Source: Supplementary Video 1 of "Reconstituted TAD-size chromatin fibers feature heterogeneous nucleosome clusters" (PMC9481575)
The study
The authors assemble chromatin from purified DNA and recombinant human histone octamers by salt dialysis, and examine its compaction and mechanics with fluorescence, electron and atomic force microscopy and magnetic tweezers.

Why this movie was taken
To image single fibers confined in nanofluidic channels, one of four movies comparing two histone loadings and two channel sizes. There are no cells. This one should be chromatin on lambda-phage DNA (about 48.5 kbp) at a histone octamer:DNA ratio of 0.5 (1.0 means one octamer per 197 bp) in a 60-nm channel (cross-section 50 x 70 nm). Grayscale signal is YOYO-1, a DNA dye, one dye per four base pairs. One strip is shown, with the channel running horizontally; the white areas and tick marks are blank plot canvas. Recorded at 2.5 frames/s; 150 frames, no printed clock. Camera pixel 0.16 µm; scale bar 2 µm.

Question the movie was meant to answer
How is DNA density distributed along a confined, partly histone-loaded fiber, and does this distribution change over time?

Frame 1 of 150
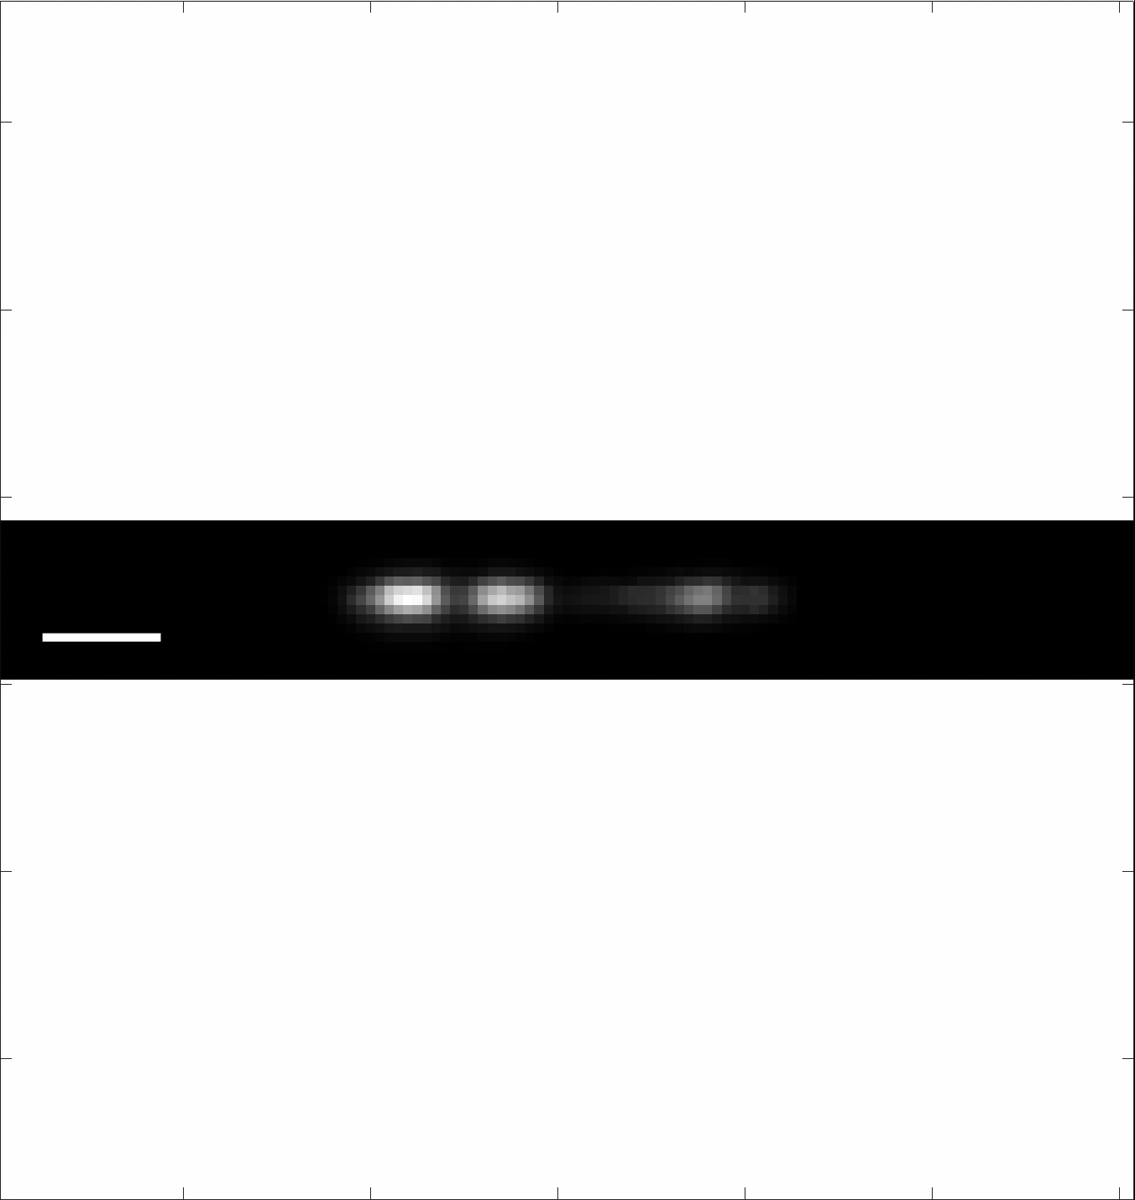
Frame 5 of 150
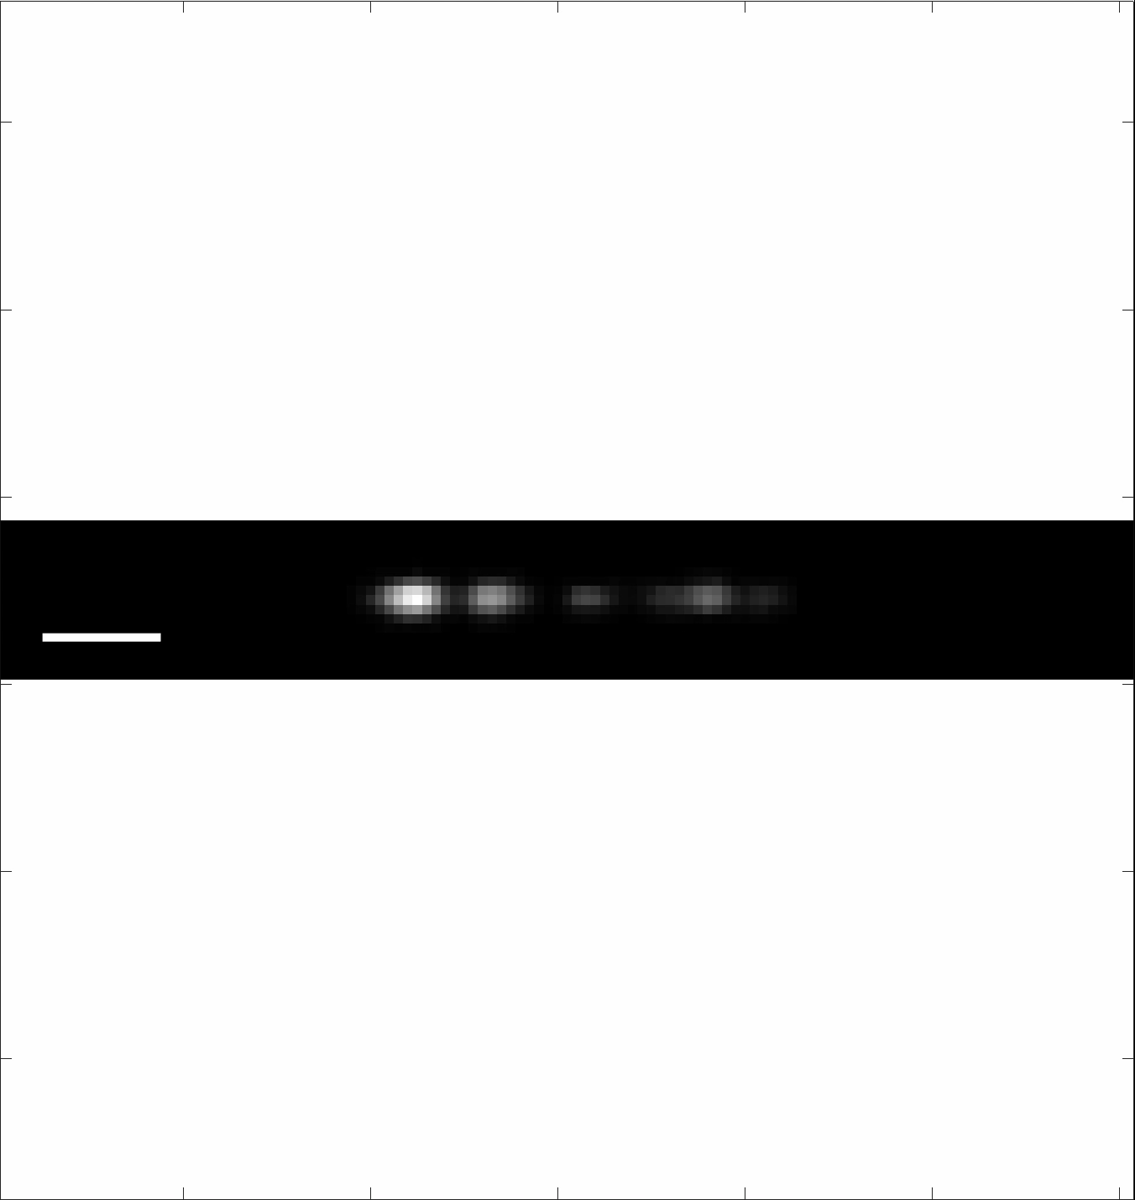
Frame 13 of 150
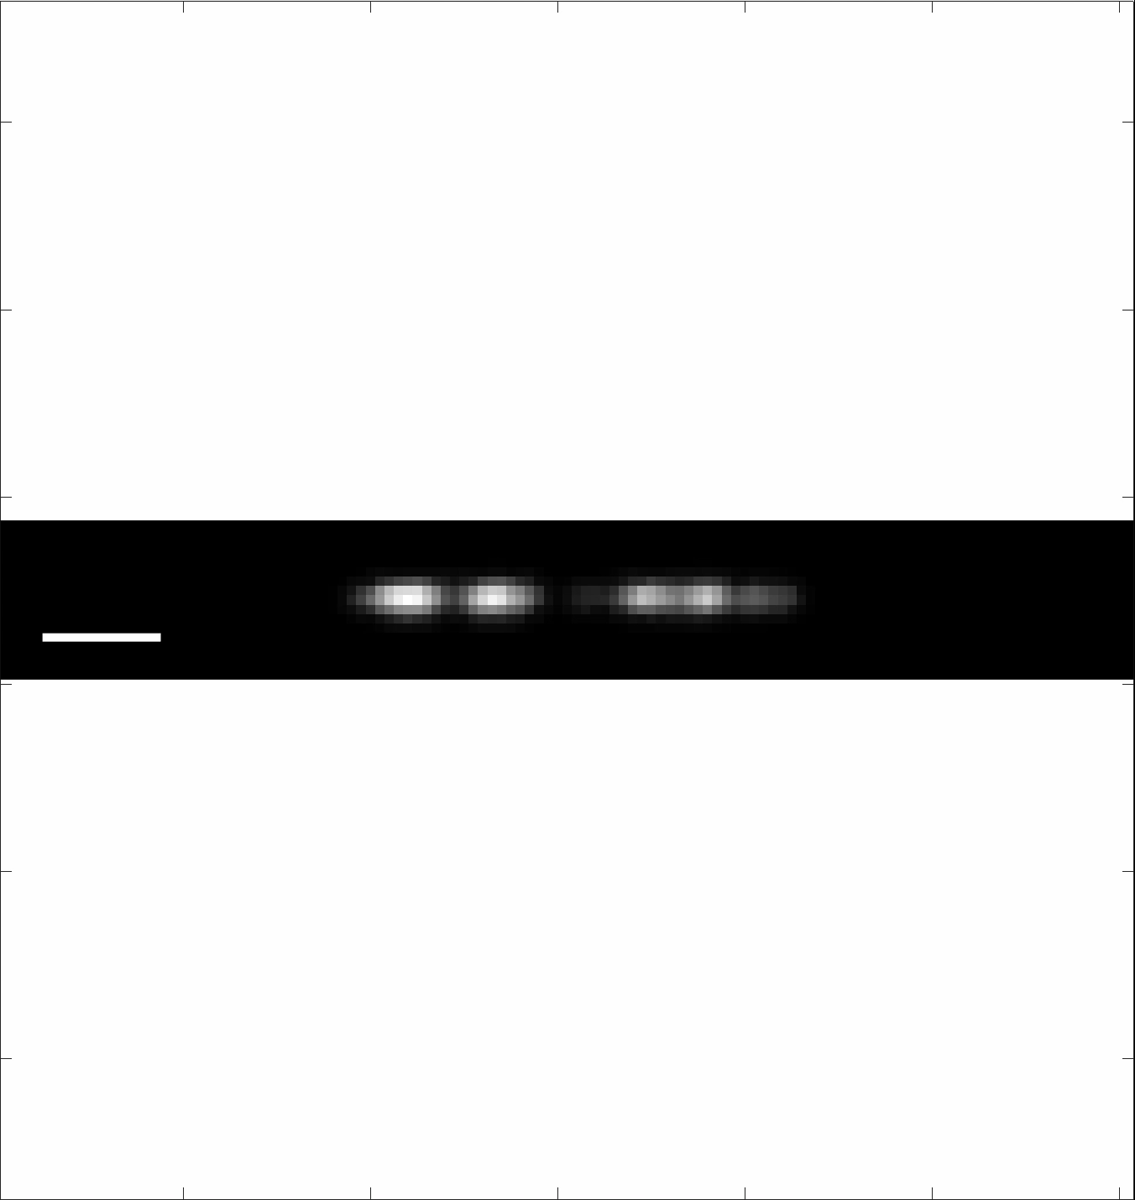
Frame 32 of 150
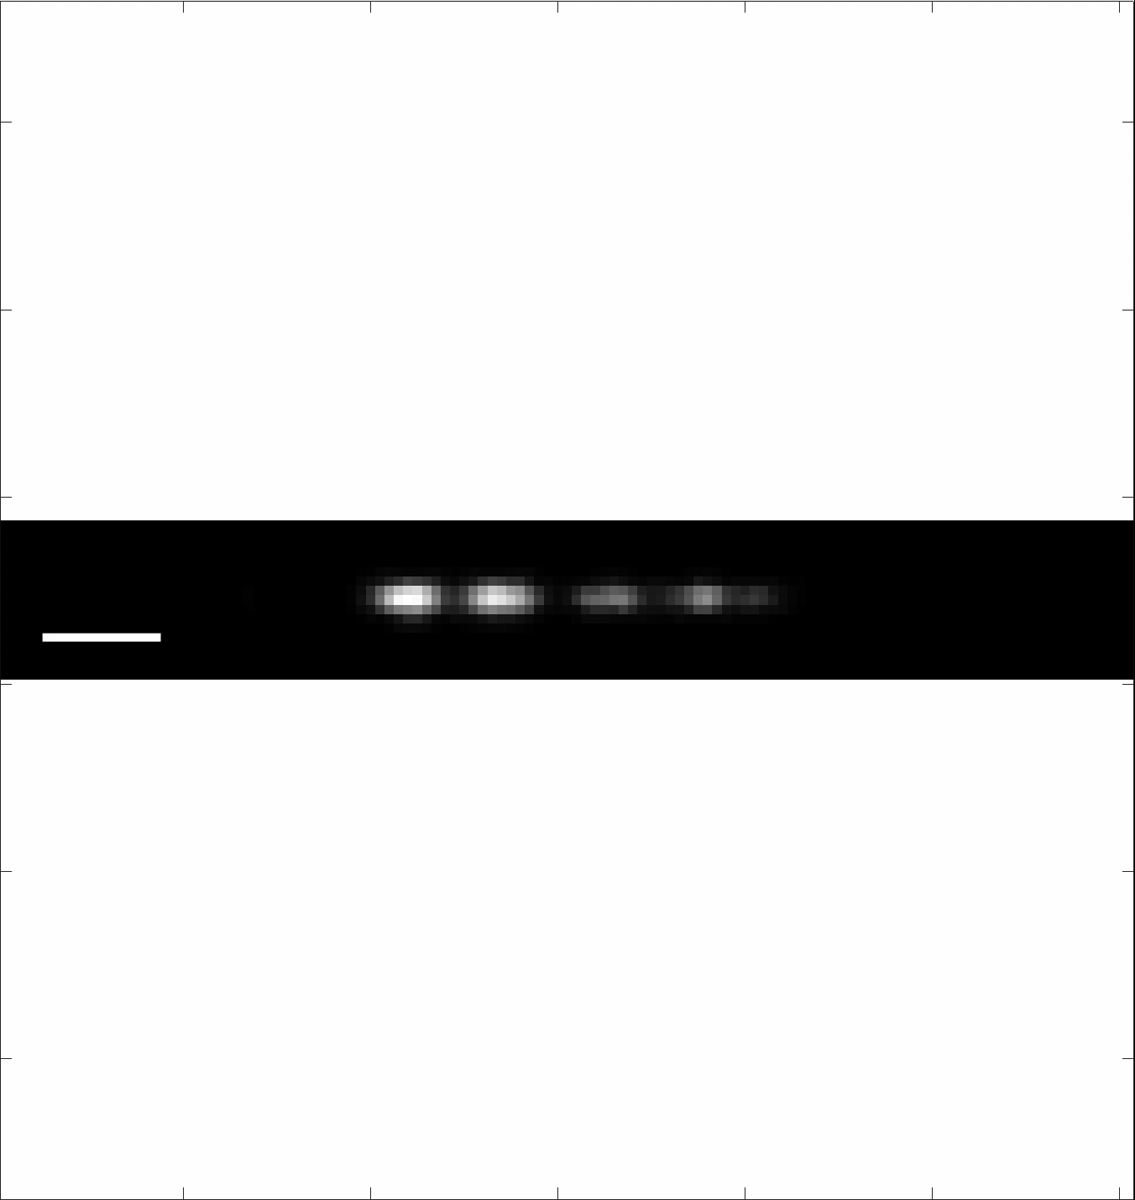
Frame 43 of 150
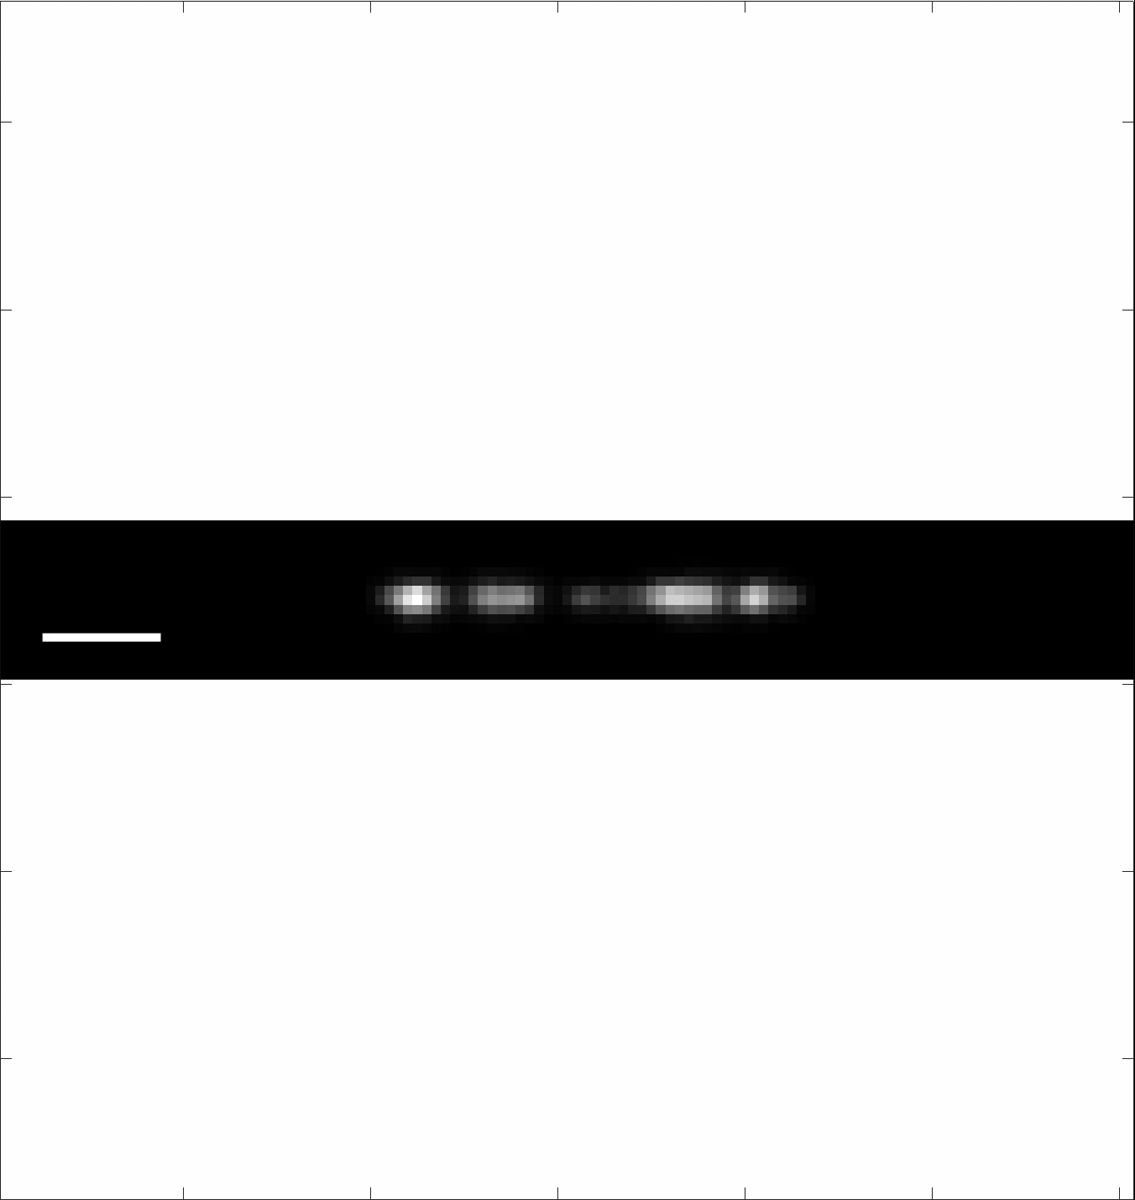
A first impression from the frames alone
The DNA-poor gaps stay in place while the dense domains between them change. The domains swap rank within seconds, yet the gap between the first and second foci is present at nearly the same channel position in almost every sampled frame. A second gap just beyond the second focus also recurs nearly fixed. In the frames where the far half resolves (for example 52, 129, 132, 136, 145), further minima appear at roughly 1.5 µm intervals. Mobile slack and transient nucleosome contacts alone would be expected to let the minima wander as much as the peaks. Fixed minima suggest permanent partitions. These could be histone-poor stretched linkers held between wall contacts, or channel irregularities that divide the fiber into compartments exchanging DNA. Fixed-pattern illumination or frame alignment could mimic this. The notes follow the peaks and do not treat the gaps as the conserved structure.

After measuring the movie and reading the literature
Chromatin fiber clusters and gaps stay in place
In one 60-second movie of a single chromatin fiber in a nanochannel, two dim gaps stay almost still while the bright clumps beside them trade brightness; most clumps also keep to home positions, which suggests, without proving it, that the fiber is held at more than one place.

First, what could not be tested. Raw frames, bare DNA in this channel, a second molecule and a displaced fiber are all missing, so what holds this fiber is inference. Fixed gaps recur in 0 of the 3 other movies.

In this one fiber, two thin stretches are strikingly persistent: the gap between the first and second domains (148 of 150 frames, SD 73 nm) and the one beyond the second domain (138 of 150, SD 111 nm). A third, inward of the terminal domain, appears in 86 frames, and its tightness (72 nm) depends partly on the search window. Minima between wander by about 250 nm, so there is no regular lattice.

The first reader set fixed gaps against changing peaks. Brightness does change, but position mostly does not. The first domain is as steady as its gap (63 nm), and others have home sites. Two model spots with fixed centres and the measured brightnesses reproduce the scatter of the first gap, which slides with the brightness ratio of its neighbours. The gap can be a valley between steady clusters.

Why does nothing travel? Domain 1 stays within about 0.01 µm², where free bare lambda DNA in a wider channel spreads by 0.21 µm² each second. The two ends wobble independently, whereas drift would move them together and centring would move them oppositely. A fixed light pattern fails as sole cause, because the two sides of each gap fluctuate separately. The likeliest reading, about 60%, is a fiber held at two or more sites. Against it, spread grows with distance from domain 1 (72, 162, 234 nm), which one holding point or frame alignment would also give, and the wide-window distance to the last minimum has an SD of 443 nm.

Signal appears to cross the first gap: the ratio of the domains falls from 1.35 to 0.19 and rebounds twice. Adding a background floor softens the fall but not the second rebound. These are autoscaled display values, so exchange of DNA itself is unproven.

The paper describes blobs on barely visible strands and says no significant sticking was seen. Figure 1D shows single stills. It does not report fixed positions. Two of the other movies have a fixed bright site; Video 3 moves. The result is a caution for one molecule: some cluster dynamics here may be exchange between held sites.

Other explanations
1. Histone-poor linkers as material partitions, no holding (15%). For: barely visible strands in the paper; AFM of 0.5 arrays shows nucleosome-free stretches (Figure 3B). Against: such gaps would travel with a free fiber, and content on the two sides changes severalfold.

2. Channel irregularities forming compartments (10% as the specific cause; not separable from wall contact here). For: fixed sites, changing content. Needs a second molecule.

3. One holding point at domain 1, or frames aligned on it, plus a stiff fiber (10%). For: spread of peaks grows away from domain 1. Against: gap 3 and peak 4 sites are tight when visible, and gap 1 to gap 3 distance has SD 100 nm (n=84). The wide-window SD of 443 nm leaves this open.

4. Fixed illumination or camera pattern as sole cause (3%). Against: gap-to-flank ratio varies (gap 1 0.11-0.52, gap 3 0.35-1.14); correlation between columns three apart drops from 0.9 to 0.2 across gap 1 and about 0 across gap 3.

5. Separate fragments or neighbouring molecules (2%). Free pieces should diffuse.

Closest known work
Nearest: PMC9481575 (source, opened). Same fiber and movie; reports blobs, thin strands and no significant sticking. Left as new: the measured fixed positions of two gaps and their flanking clusters in this one fiber.

PMC6030079 (opened): free bare lambda DNA diffuses in 100-nm silica channels; BSA used in some runs to prevent sticking, so sticking is a known concern. No histones, other device.

PMC3057976 (opened in passages): internal-segment fluctuation of bare DNA, including 50 x 70 nm channels. Numbers missing from the text supplied, so no quantitative comparison.

PMC4417175 (opened in passages): T4 DNA with Hfq in nanochannels; no gap analysis in the passages read.

Reference 27 of the source (chromatin on T4 DNA in channels) was not found in the searches and is unread; it could already report this.

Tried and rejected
- Gaps more conserved than peaks as a general rule: rejected (peak 1 SD 63 nm, gap 1 SD 73 nm).
- Regular 1.5 µm lattice of minima: rejected.
- Domain length independent of content: rejected; Spearman 0.68, length 1.63-2.24 µm.
- Third gap fixed without a search window: not upheld (SD 443 nm, n=107).
- Brightest-pixel tracking as a test of pinning: uninformative, and in form against (SD 1.36 µm here, 1.01 µm in mobile Video 3).
- Fixed pattern as sole cause: rejected.
- Background floor as the cause of the content rebound: rejected for floors tested.
- Repeated frames: none. Successive frames correlate at 0.96, so independent samples are fewer than 150.

